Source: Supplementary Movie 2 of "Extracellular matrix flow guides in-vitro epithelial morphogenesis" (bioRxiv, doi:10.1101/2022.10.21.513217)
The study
The authors add Matrigel, an extracellular matrix (ECM) preparation, diluted in growth medium to confluent monolayers of human pluripotent stem cells, and examine how the matrix and the cell layer affect each other.

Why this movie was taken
To follow the added matrix over time by live confocal microscopy. Matrigel (10% in medium) was mixed with 200 nm fluorescent particles (FPs) as a tag and placed on cells of a ZO1-GFP tight junction reporter line; the opening frame shows only particles. Left: 3D reconstruction of the FPs, coloured by height (blue 0, green about 200, red 400 µm). Right: top view of the Matrigel-monolayer interface, in orange on black; the line marks where it comes from. Clock in hh:mm, starting at 00:00. The text describes 24 h of imaging, at 15 min intervals; the last frame supplied also reads 00:00, so the movie may return to its start. Scale bar lengths are not printed. There is no caption; other panels may appear later.

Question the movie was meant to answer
Does the distribution of the tagged matrix change over time, in the plane and in height, and if so how?

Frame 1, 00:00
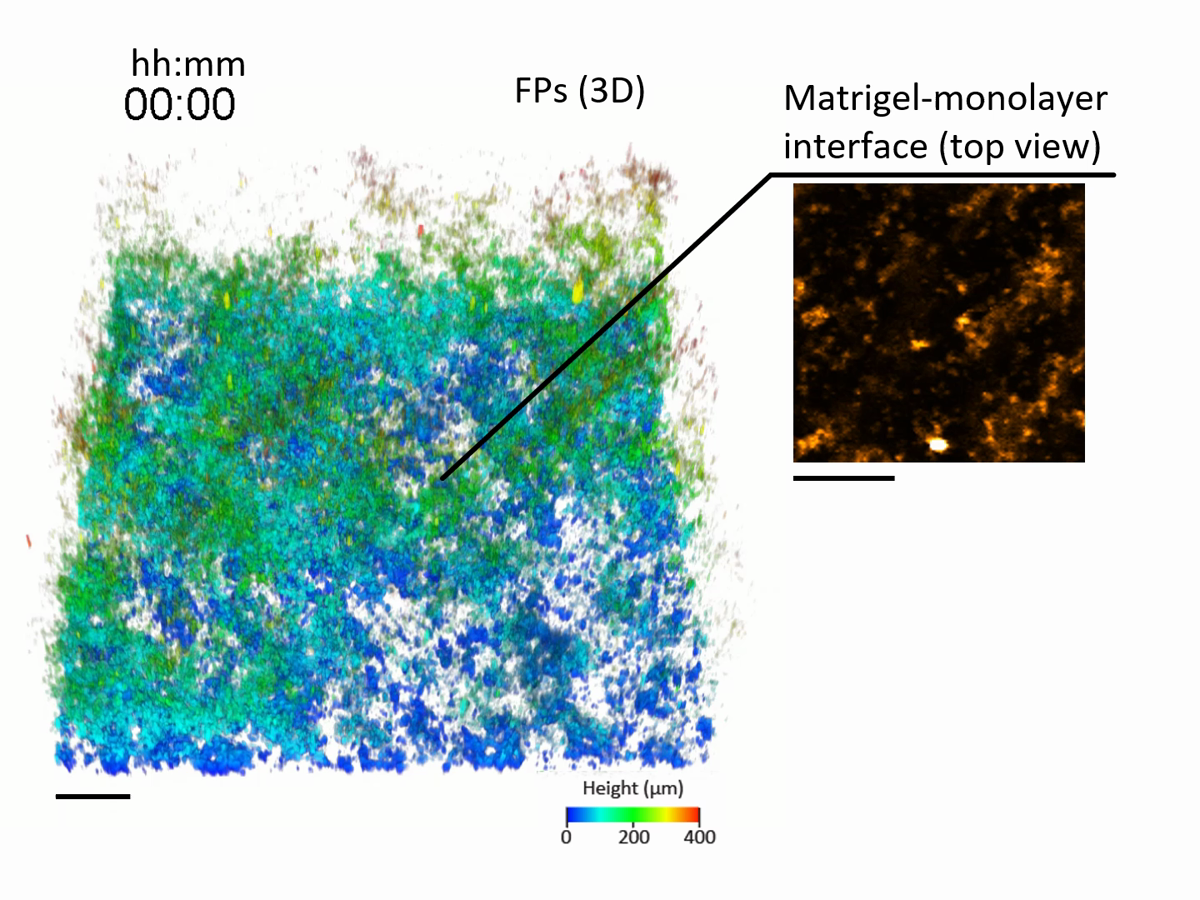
The system is a confluent epithelial sheet of human pluripotent stem cells with Matrigel laid over it. Matrigel is a basement membrane extract rich in laminin and collagen IV, which self-assemble when warmed; at 10% it probably forms soft, loosely connected aggregates rather than a firm gel. In such sheets, ZO1-containing tight junctions seal neighbouring cells and separate the apical face from the basal face, where cells normally grip matrix through integrins. Here the matrix arrives on the apical side. The experiment asks whether it stays dispersed, settles under gravity, or is gathered and reorganised, perhaps by cells binding it and pulling with actomyosin. The cells are not visible in this frame, so the particles stand in for the matrix, provided they remain attached to it.

At the start, the tagged matrix is a deep, uneven suspension. Most of it lies between the cell surface and about 200 µm, with sparser material reaching toward 400 µm, and gaps in the upper layers expose deposits near the base. At the interface, the matrix forms small, irregular clumps and diffuse patches separated by nearly empty areas, with no continuous network. One very bright spot is probably a particle aggregate. This patchiness probably reflects mixing and early assembly, so it cannot yet be credited to the cells.

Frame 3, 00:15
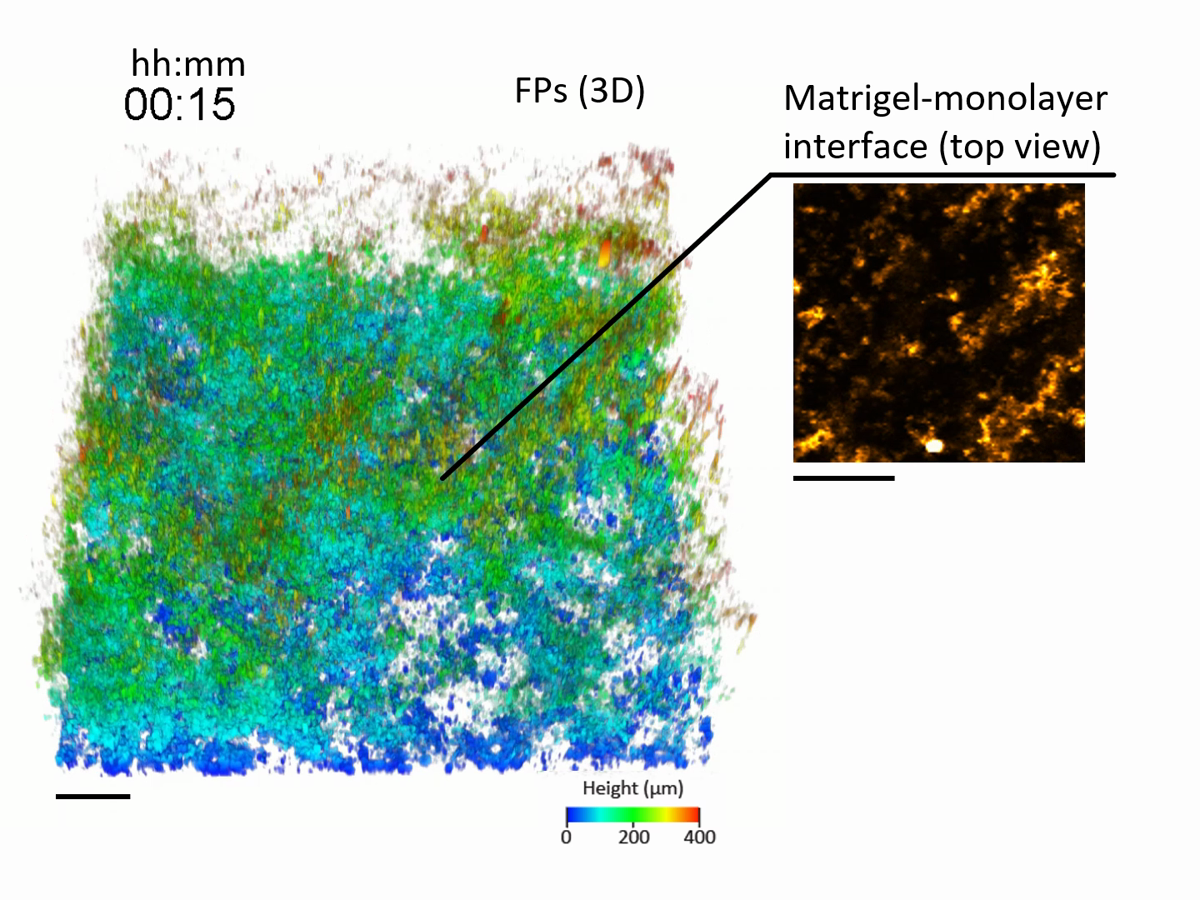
Over these 15 minutes the matrix at the cell surface stays put and thickens, while the suspension above it is still rearranging. At the interface, the main patches and the very bright aggregate keep their positions, but the patches become denser and more sharply clumped. This suggests that the first deposits are already held, by adhesion to the cells or to one another, and are gaining material. Settling from above and laminin-collagen IV self-assembly on warming could both do this without any pulling by cells.

Higher up, tagged matrix fills many of the earlier gaps and is more abundant at about 200-300 µm. One large particle clump, if it is the same one, now lies higher. Simple sinking would not lift material, so convection in the warming medium probably contributes, along with matrix arriving from above the imaged volume; a small focus shift could add to the apparent rise. The empty areas at the interface persist, and no continuous network has formed.

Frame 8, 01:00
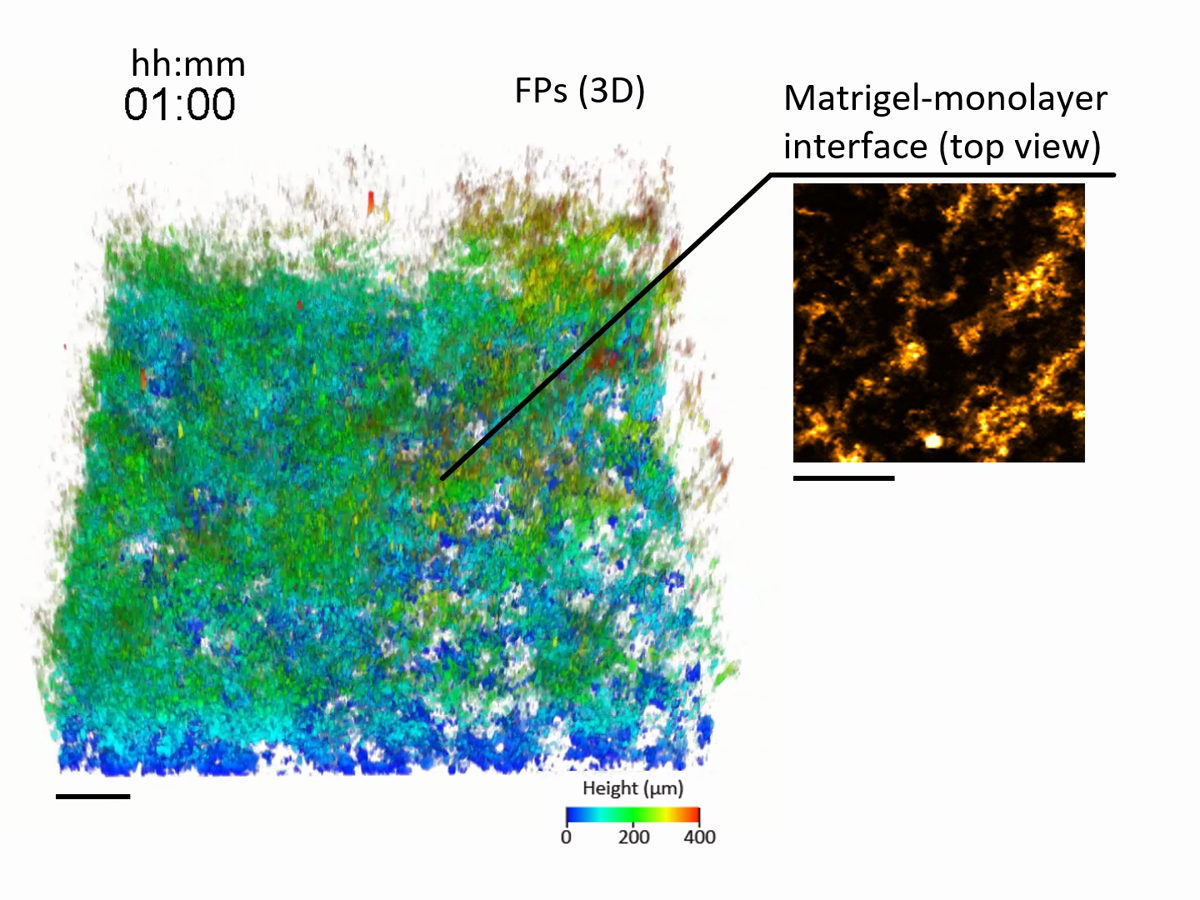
The matrix first lifts a little further and then settles, while the deposits on the cell surface grow and begin to join. Above the monolayer, the share of visible matrix lying above 200 µm peaks between 00:15 and about 00:30, then falls by roughly a third or more by 01:00, leaving mostly matrix at about 100-200 µm, although one side keeps a high cloud. A rise followed by a fall fits convection in the warming medium that fades and lets clumps sink or link together. Gaps through to the base persist, so settling has not produced an even blanket.

At the interface, the main patches stay nearly in place but become thicker and brighter, and a small deposit near the centre grows into a clump with a short strand. Neighbouring patches thus start to form a coarse, still broken network. Sticking of arriving matrix to existing deposits, through laminin-collagen IV assembly, probably explains this. Cell adhesion or pulling could contribute, but inward drift of the patches is very slow, so traction is not yet needed.

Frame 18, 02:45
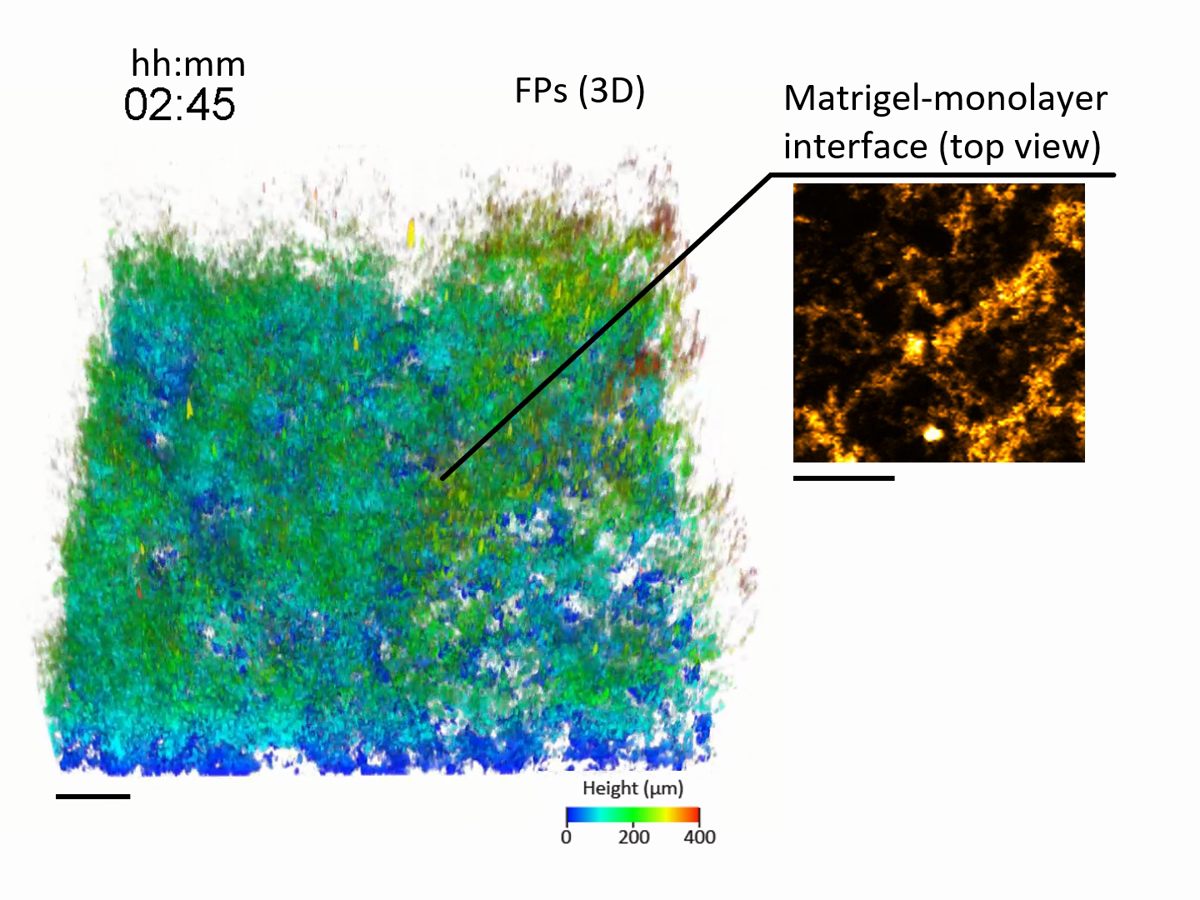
The matrix on the cell surface is now linking into strands, with its first sign of in-plane reorganisation. The large patch beside the central clump becomes longer and more strand-like, joins a smaller neighbouring deposit by about 01:45, and then nearly bridges to the central clump, forming a diagonal band. A second band becomes more continuous near the bright aggregate. Both the aggregate and the central clump hold their positions, so the whole layer is not sliding. Some nearby patches become thinner as the bands form, which suggests redistribution as well as deposition. Laminin-collagen IV cross-linking could knit touching deposits together; cells pulling on adherent matrix is now more plausible, but still unproven without seeing the cells.

Above, settling is slow and incomplete. A large clump, if it is the same one, sinks from near 400 to about 300 µm while drifting sideways, and the high cloud thins slightly. Most matrix remains at 100-200 µm, probably supported by its own loose network, with gaps persisting.

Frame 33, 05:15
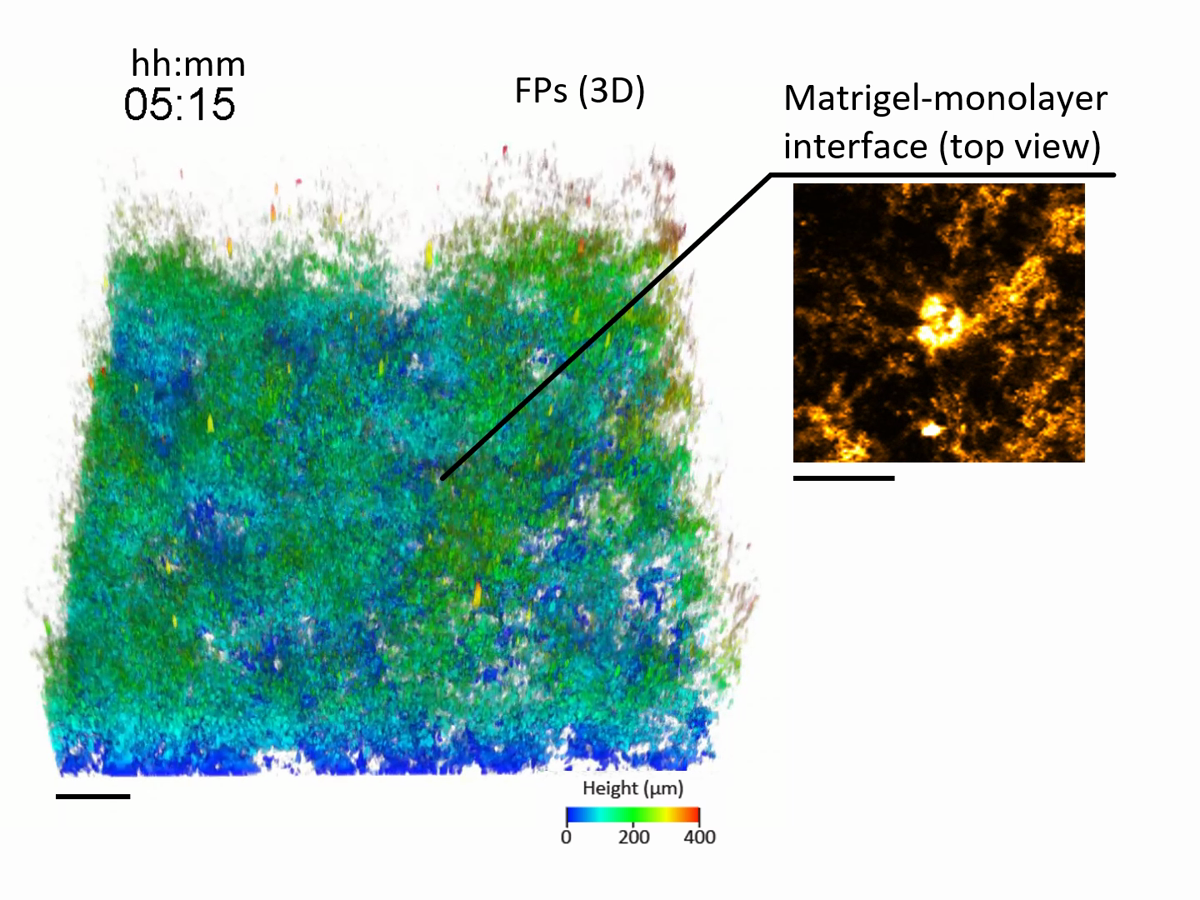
Matrix at the cell surface is now being gathered inward around one focus, the first clear convergence in the movie. The central clump first fuses with the near end of the diagonal band and a short strand beside it, making a branched deposit. The branches then shorten and thicken over about an hour, and by 05:15 they have rounded into a dense ring with a small dark core. The clump shifts slightly toward the band, while faint strands on its other side thin or disappear. The bright aggregate barely moves, so this is local contraction rather than sliding of the whole layer.

Settling alone would not shorten branches sideways, so pulling by cells through integrins and actomyosin is now a stronger explanation, though contraction of the matrix itself remains possible. The core may be a cell or cell group, but none is visible.

Above, isolated clumps keep sinking, the high cloud thins and some gaps narrow, yet most matrix stays suspended at 100-200 µm.

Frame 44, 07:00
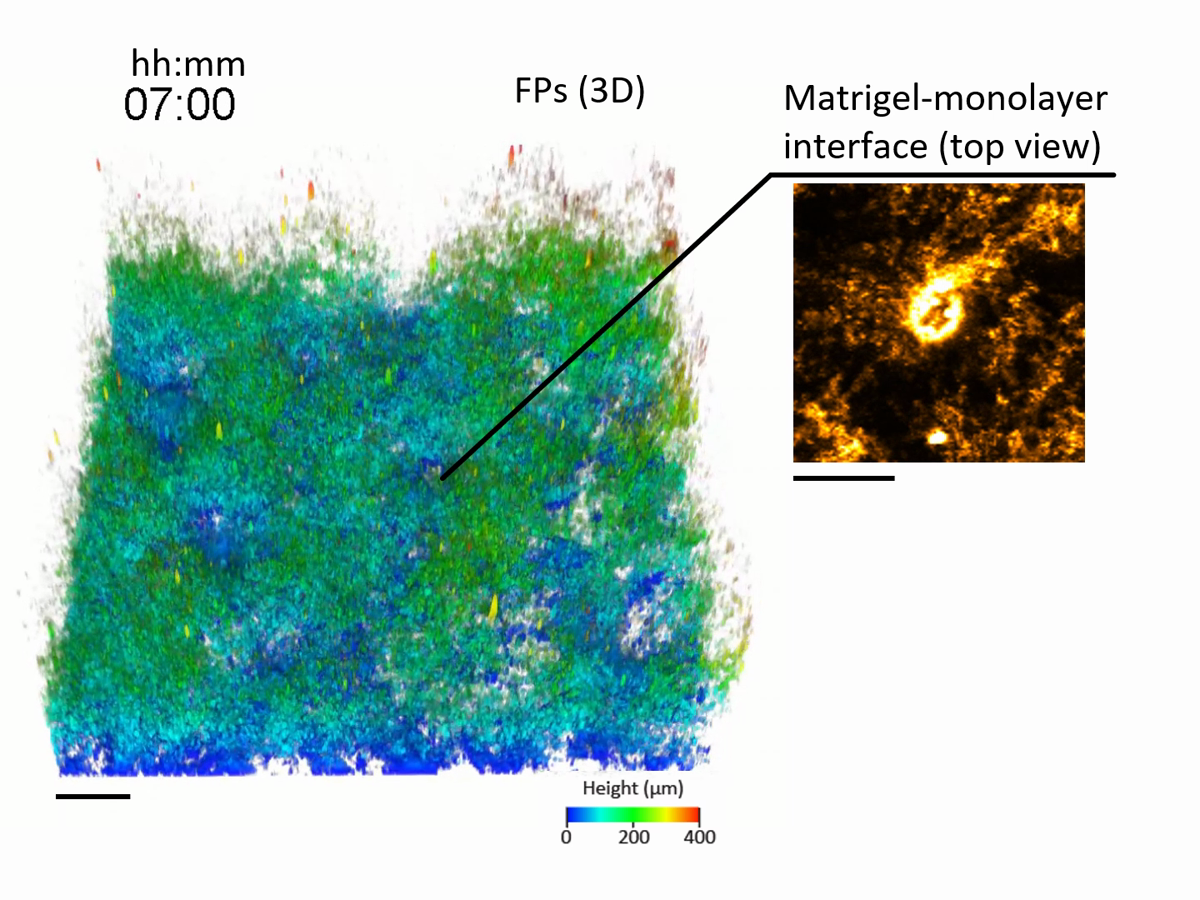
The gathered matrix is now opening into a hollow ring while staying tied to the neighbouring band. At 05:15 the central deposit was compact with a small, broken core. By about 06:15 it has a nearly continuous wall, and it then widens and elongates into an oval aligned roughly with the band. The band becomes narrower and more continuous where it joins the ring, as if under tension, and the ring shifts slightly toward it. Faint matrix reappears on the opposite side, partly in streaks directed at the ring, so its earlier loss was not permanent.

Uniform contraction would have closed the core, so matrix is probably being drawn in and then held around something, perhaps a cell group that is spreading or rising. A mound of matrix crossing the imaged plane would also look like a ring; the cells are not shown.

Above, there is little net settling: most matrix remains at about 100-200 µm, and some gaps on one side widen, suggesting slow rearrangement of a loose network.

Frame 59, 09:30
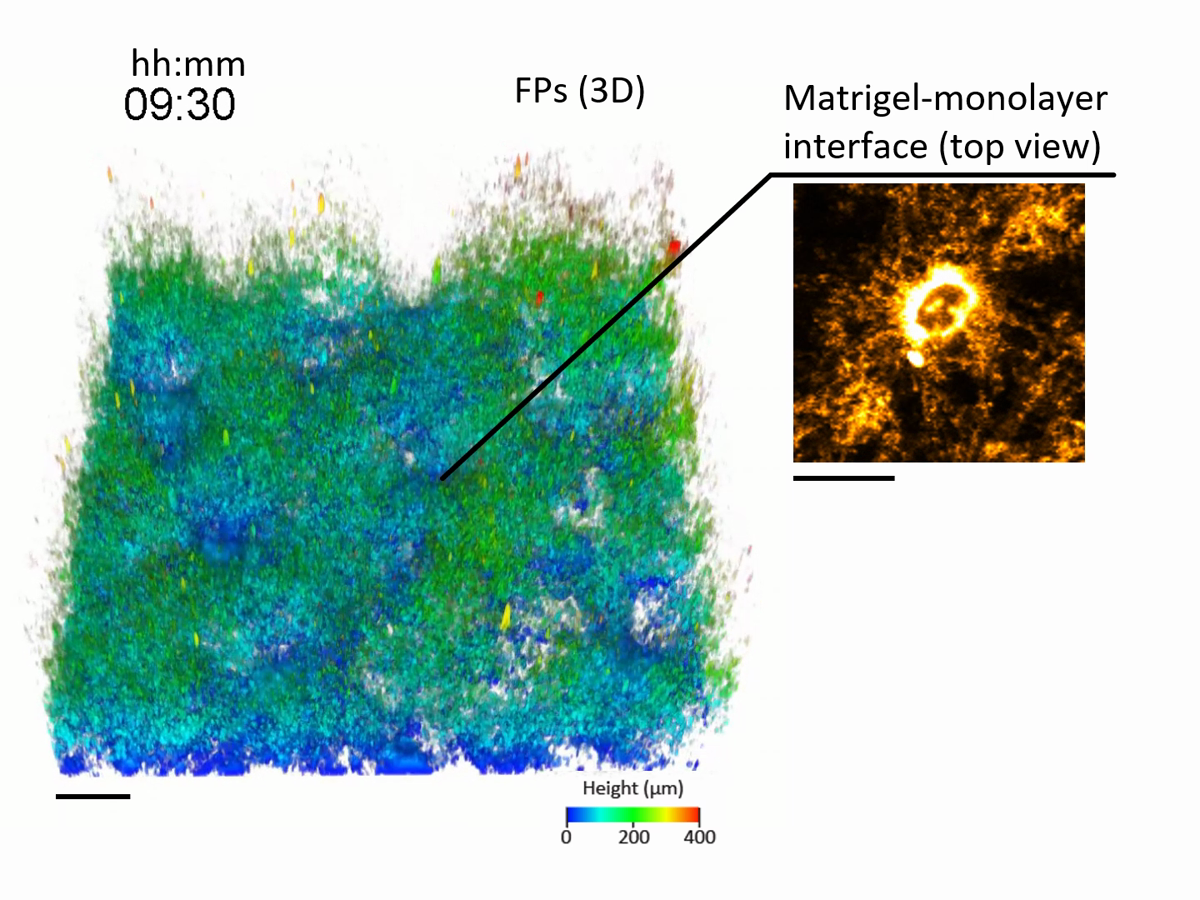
The central ring is now drawing in matrix from all around it, so the gathering has become radial and long-range. By about 08:15 fine streaks fringe the ring, and inward movement of the surrounding matrix, only about 1-2% of the field width per hour around 07:00, rises to about 5-6% per hour by the end of the interval. The bridge to the diagonal band is absorbed, leaving a gap, while the ring wall thickens and the core widens about threefold. The bright aggregate, nearly stationary until about 08:00, then travels toward the ring at increasing speed and reaches its edge by 09:30. The patch beyond it also shifts inward, so the earlier picture of purely local contraction now needs extending.

Settling cannot explain this directed, accelerating movement. Cells probably pull through integrins and actomyosin, with the linked matrix transmitting tension outward; in collagen gels, cell groups produce aligned, denser tracts over long distances (PMC2691583). Flow of the cell sheet toward the focus could also carry matrix. The open, growing core fits a widening cell mound, but no cells are shown.

Above, most matrix still hangs at 100-200 µm with little net settling, but smooth, low swellings begin to show through several basal depressions, so the ring is probably not the only site.

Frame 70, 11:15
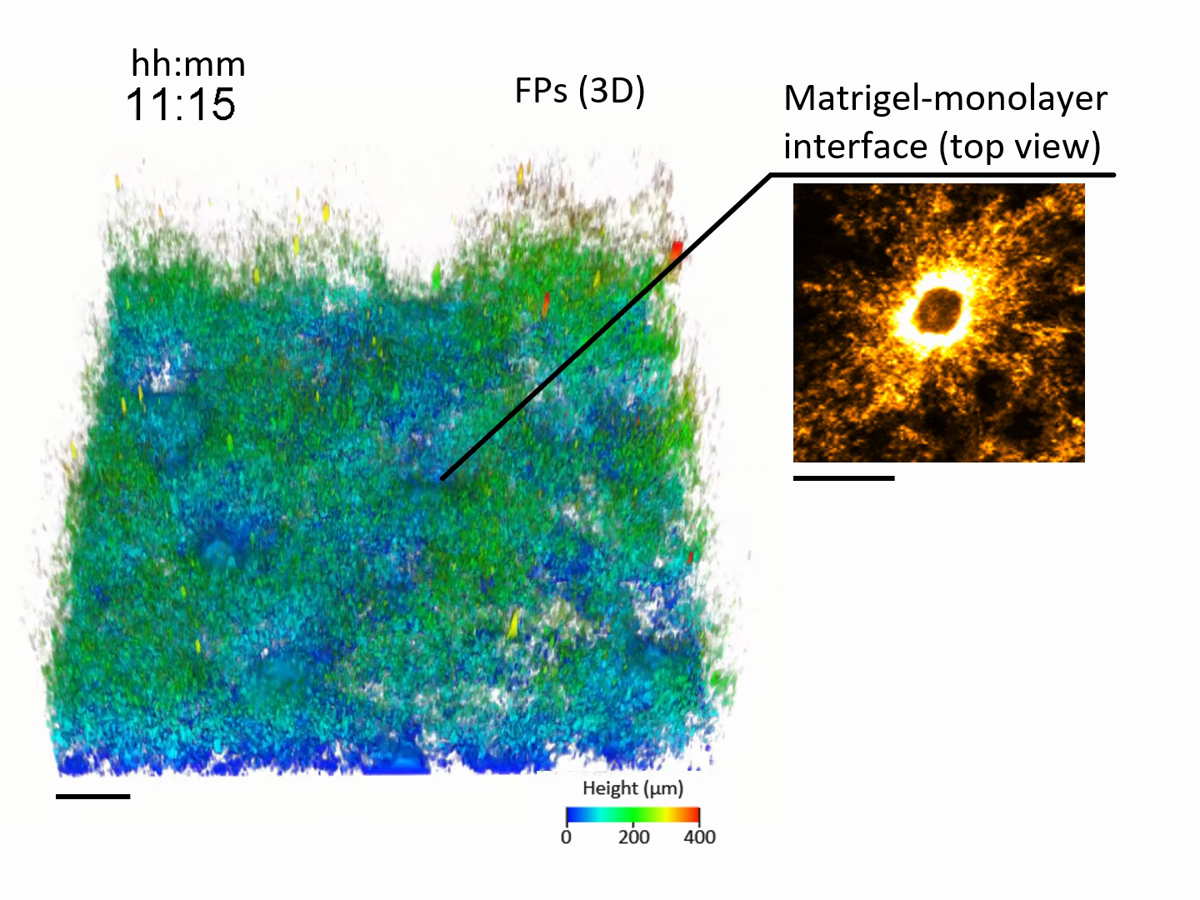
The focus now works as a steady radial collector, consolidating the matrix it has pulled in. Inward movement reaches about 7% of the field width per hour, the fastest so far, and radial order across the field becomes clearest between about 10:15 and 11:15. The bright aggregate merges with the ring by about 10:00, and the ring wall thickens around its whole circumference. The patch beyond it stretches into a streak pointing at the ring and shortens inward by 11:15, while streaks on the other sides also align radially. This strengthens the case for tension carried through linked matrix, although flow of the cell sheet remains possible.

The core loses its internal matrix by about 11:00 and rounds up, because its short axis widens while its long axis shortens; its clear area grows by about a third to a half. The collector therefore enlarges both by opening its centre and by outward accumulation. Cells probably occupy the core and exclude particles, perhaps as a mound that has lifted its matrix cap above this plane.

Elsewhere, smooth, low domes become clearer within basal depressions, some with higher centres. Similar gathering therefore probably occurs at several sites. Overhead, some gaps narrow, but most matrix stays at 100-200 µm, so collection still outpaces general settling.

